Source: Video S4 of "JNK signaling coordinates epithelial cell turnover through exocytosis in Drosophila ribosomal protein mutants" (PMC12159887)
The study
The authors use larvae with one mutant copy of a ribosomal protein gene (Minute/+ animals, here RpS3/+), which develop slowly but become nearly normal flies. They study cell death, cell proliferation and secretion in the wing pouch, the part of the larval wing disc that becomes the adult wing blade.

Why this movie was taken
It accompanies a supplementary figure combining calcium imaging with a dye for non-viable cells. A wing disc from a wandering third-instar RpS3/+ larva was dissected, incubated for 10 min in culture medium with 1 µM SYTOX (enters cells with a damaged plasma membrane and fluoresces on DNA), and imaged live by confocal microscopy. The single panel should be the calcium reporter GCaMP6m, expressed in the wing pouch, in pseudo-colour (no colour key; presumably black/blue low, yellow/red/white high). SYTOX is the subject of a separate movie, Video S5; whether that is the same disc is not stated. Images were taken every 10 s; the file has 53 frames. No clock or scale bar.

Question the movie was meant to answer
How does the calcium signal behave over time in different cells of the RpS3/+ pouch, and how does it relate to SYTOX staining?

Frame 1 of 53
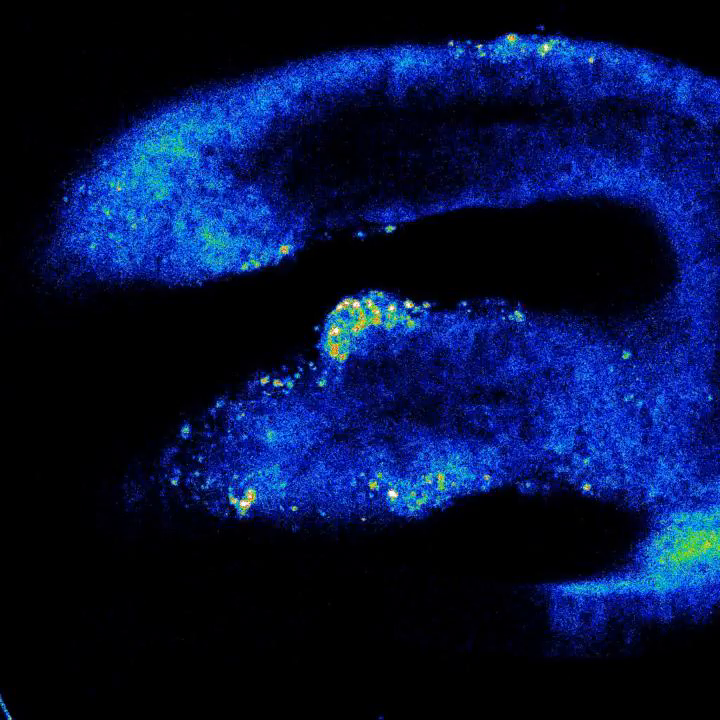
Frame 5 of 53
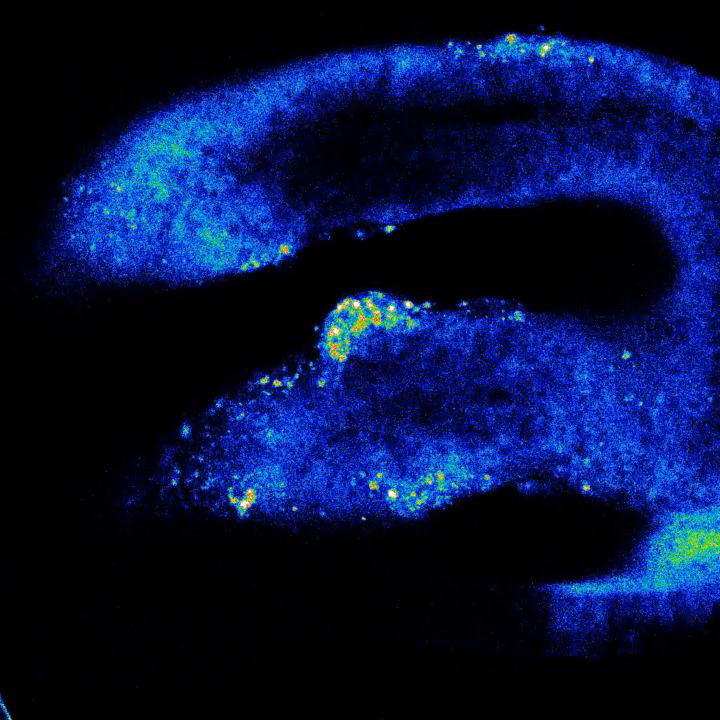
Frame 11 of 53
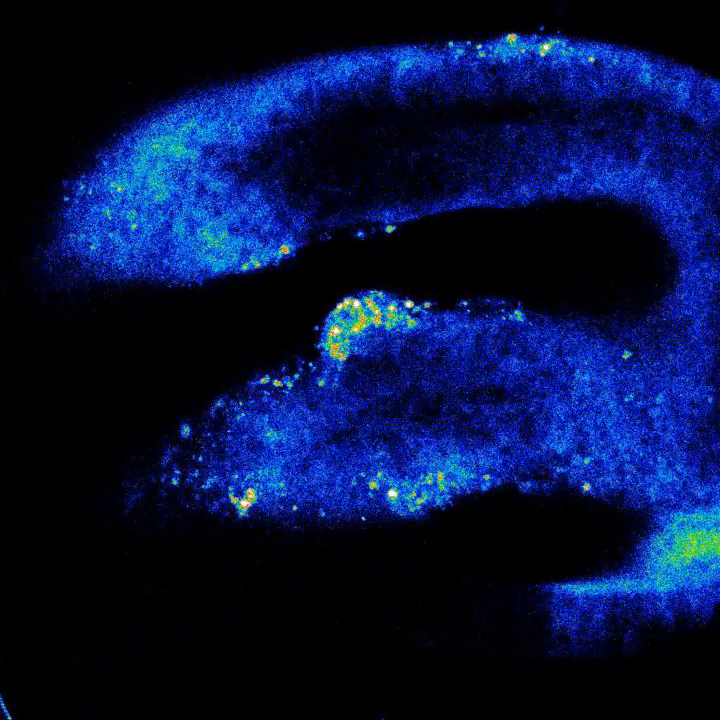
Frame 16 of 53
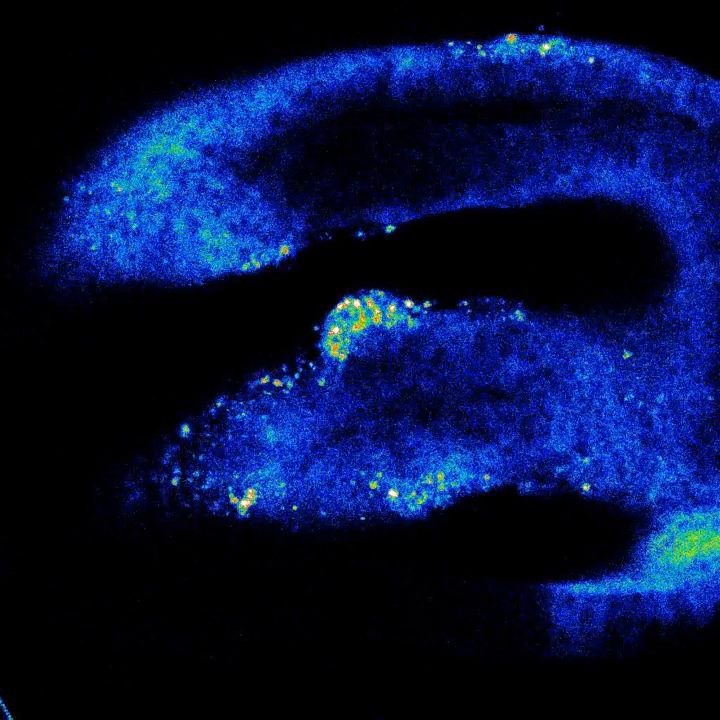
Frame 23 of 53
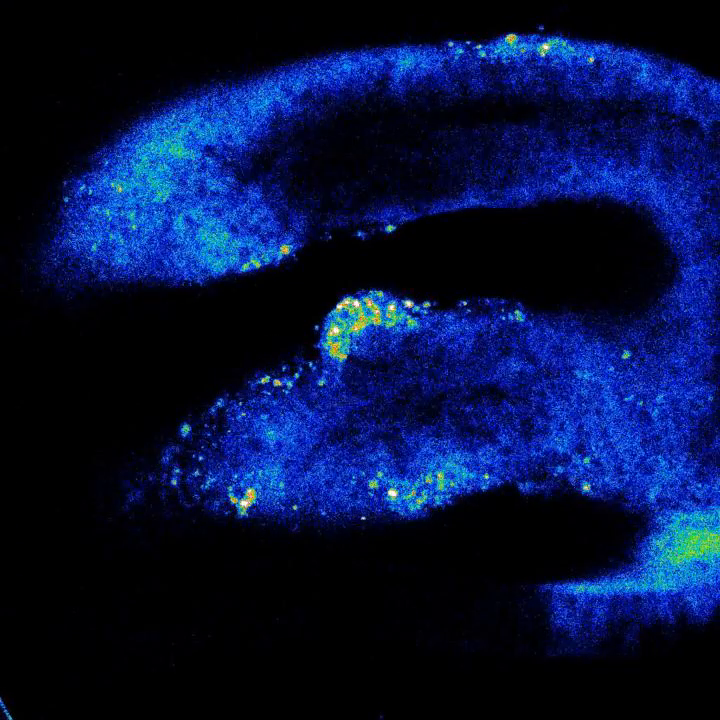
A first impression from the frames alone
The sustained 'calcium-high' cells may be mostly SYTOX light in the GCaMP6m channel. Seen in frames: the bright bodies hold position and intensity, with no oscillation. According to the notes, all the strongest bodies are SYTOX-positive in Video S5, and the three new bodies rise in both recordings together, over the same area and in nearly the same ratio. Known: a soluble reporter should escape from a widely torn cell, and green SYTOX overlaps GCaMP emission, although the dye variant is not stated. Inference: dye light alone could produce the apparent link between lasting calcium elevation and non-viability. Real high calcium in partly permeable cells remains possible.

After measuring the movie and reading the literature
"Calcium-high" dying cells may be death-dye bleed-through
In the one disc recorded with dye, 78 of the 84 brightest spots in the calcium channel sit on a spot in the dead-cell dye channel and copy its shape and brightness, so most of that light is probably dye leaking into the calcium channel, although this needs a dye-only control that does not exist in the paper's files.

The deciding controls, SYTOX on a disc without GCaMP and the same disc without dye, are not in the files, so the cause below is inferred from one disc.

Minute wing pouches contain fields of dying cells. The source paper reports that cells with lasting calcium signal also take up SYTOX, and suggests that calcium drives their secretion. The first reader asked whether the bright bodies in the calcium channel are dye seen through the wrong window.

What is seen: S4 and S5 are one disc in register. Of the 84 strongest calcium-channel bodies, 78 lie within 3 px of a dye body, against 3.7% in shifted controls. The images match in fine detail (r 0.966), in width and centre (n=117), and with a similar gain in six of six areas. Two bodies appear within one 10-s step, frames 28 and 39, in both channels at once, without an earlier calcium rise. The reader's third new body, and the claim that every body is steady, are not confirmed; other risers are gradual and one fluctuates in both channels.

What it suggests: a calcium reporter should vary with how much reporter is present. Here the excess follows the dye, and is not larger where surrounding GCaMP is brighter. The reverse leak fails: bright tissue and one genuine calcium flash leave almost nothing in the dye channel. Dye light in the GCaMP window is the simplest account, about 68% likely.

What speaks against it: the dye is SYTOX Blue, peaking at 444/480 nm, so overlap is less than the reader supposed. The additive fit has a non-zero intercept and a surround coefficient below one. Small fluctuations couple weakly. Six of 84 bodies lack a near dye peak. Calcium-flooded fragments that keep their reporter, or autofluorescent debris, remain possible.

The other movies cannot settle this. Three of three no-dye movies lack such fields of bodies (0-2 above threshold against 69), but are different discs at different settings. The paper's Fig 1M,P shows a few persistent cells in RpS3/+, fewer with Puc, in recordings whose legend mentions no dye. Dye does not explain those, so the claim of persistent calcium survives. What weakens is the evidence that such cells are SYTOX-positive, since the two channels of Fig S1J look alike and I found no single-dye control.

Nearest opened paper: PMC11232372, which corrected crosstalk between GCaMP and a death dye. The kind of artefact is known; this is a warning, not new biology.

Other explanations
1. Real sustained calcium in permeable fragments retaining GCaMP, as main source: about 18%. For: calcium would enter with the dye; no-dye persistent bodies in Fig 1M,P; GCaMP-filled cells are abundant where PI-positive cells are in brain slices (PMC11232372). Against: must give light proportional to dye with a similar gain, in the dye's shape, not rising with surrounding GCaMP.
2. Autofluorescent dead material in both channels: about 9%. For: corner object in both channels. Against: not seen at this brightness in S1-S3, which are other discs.
3. Reverse leak, GCaMP into SYTOX: about 2%. Against: at equal GCaMP index (0.35-0.45) notum-side tissue has SYTOX 0.009-0.012 and wing bodies 0.23-0.28; the GCaMP-only transient leaves no dye trace (1 of 1).
4. Drift, compression, repeated frames: about 1%.
5. Round, dense fragments being bright in any channel: about 2% alone.
Mixtures of 1 and the leak are possible in any body. The two one-step appearances may be fragments entering the plane, so they say nothing firm about the order of calcium rise and membrane rupture.

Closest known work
PMC11232372 (opened) is nearest: GCaMP6s with propidium iodide; removes 1,543 false dye-positive cells due to green bleed-through. Same: crosstalk between a calcium reporter and a viability dye. Differs: opposite direction, other dye and tissue; also supports the real-calcium rival.
PMC2442066 (opened): SYTOX Blue 444/480 nm, collected at 475-500 nm; chose SYTOX Orange with GFP to avoid overlap. Does not measure Blue in a GFP window.
PMC12159887 (source, opened): reports the overlap as biology.
PMC8246296 (abstract only): false colocalization by dye blue-conversion.
Left as new: only the measurement that this paper's two channels are near-copies; the kind of artefact is known.

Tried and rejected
GCaMP rise before dye entry: none in 2 of 2 clean steps; a third riser gave lag 0, two gradual risers gave -7 and +1 frames and are not informative. Reverse leak: rejected. Drift and repeated frames: rejected. Excess growing with surrounding GCaMP: not found; a slight opposite trend, unexplained. Small-fluctuation coupling: weak, inconclusive. Fixed-threshold persistence: too sensitive to dim sites. Colour inversion is limited by chroma compression; slopes are display-unit gains, not photon fractions. Not runnable: dye-only, no-dye same disc, calcium removal, spectral scan.

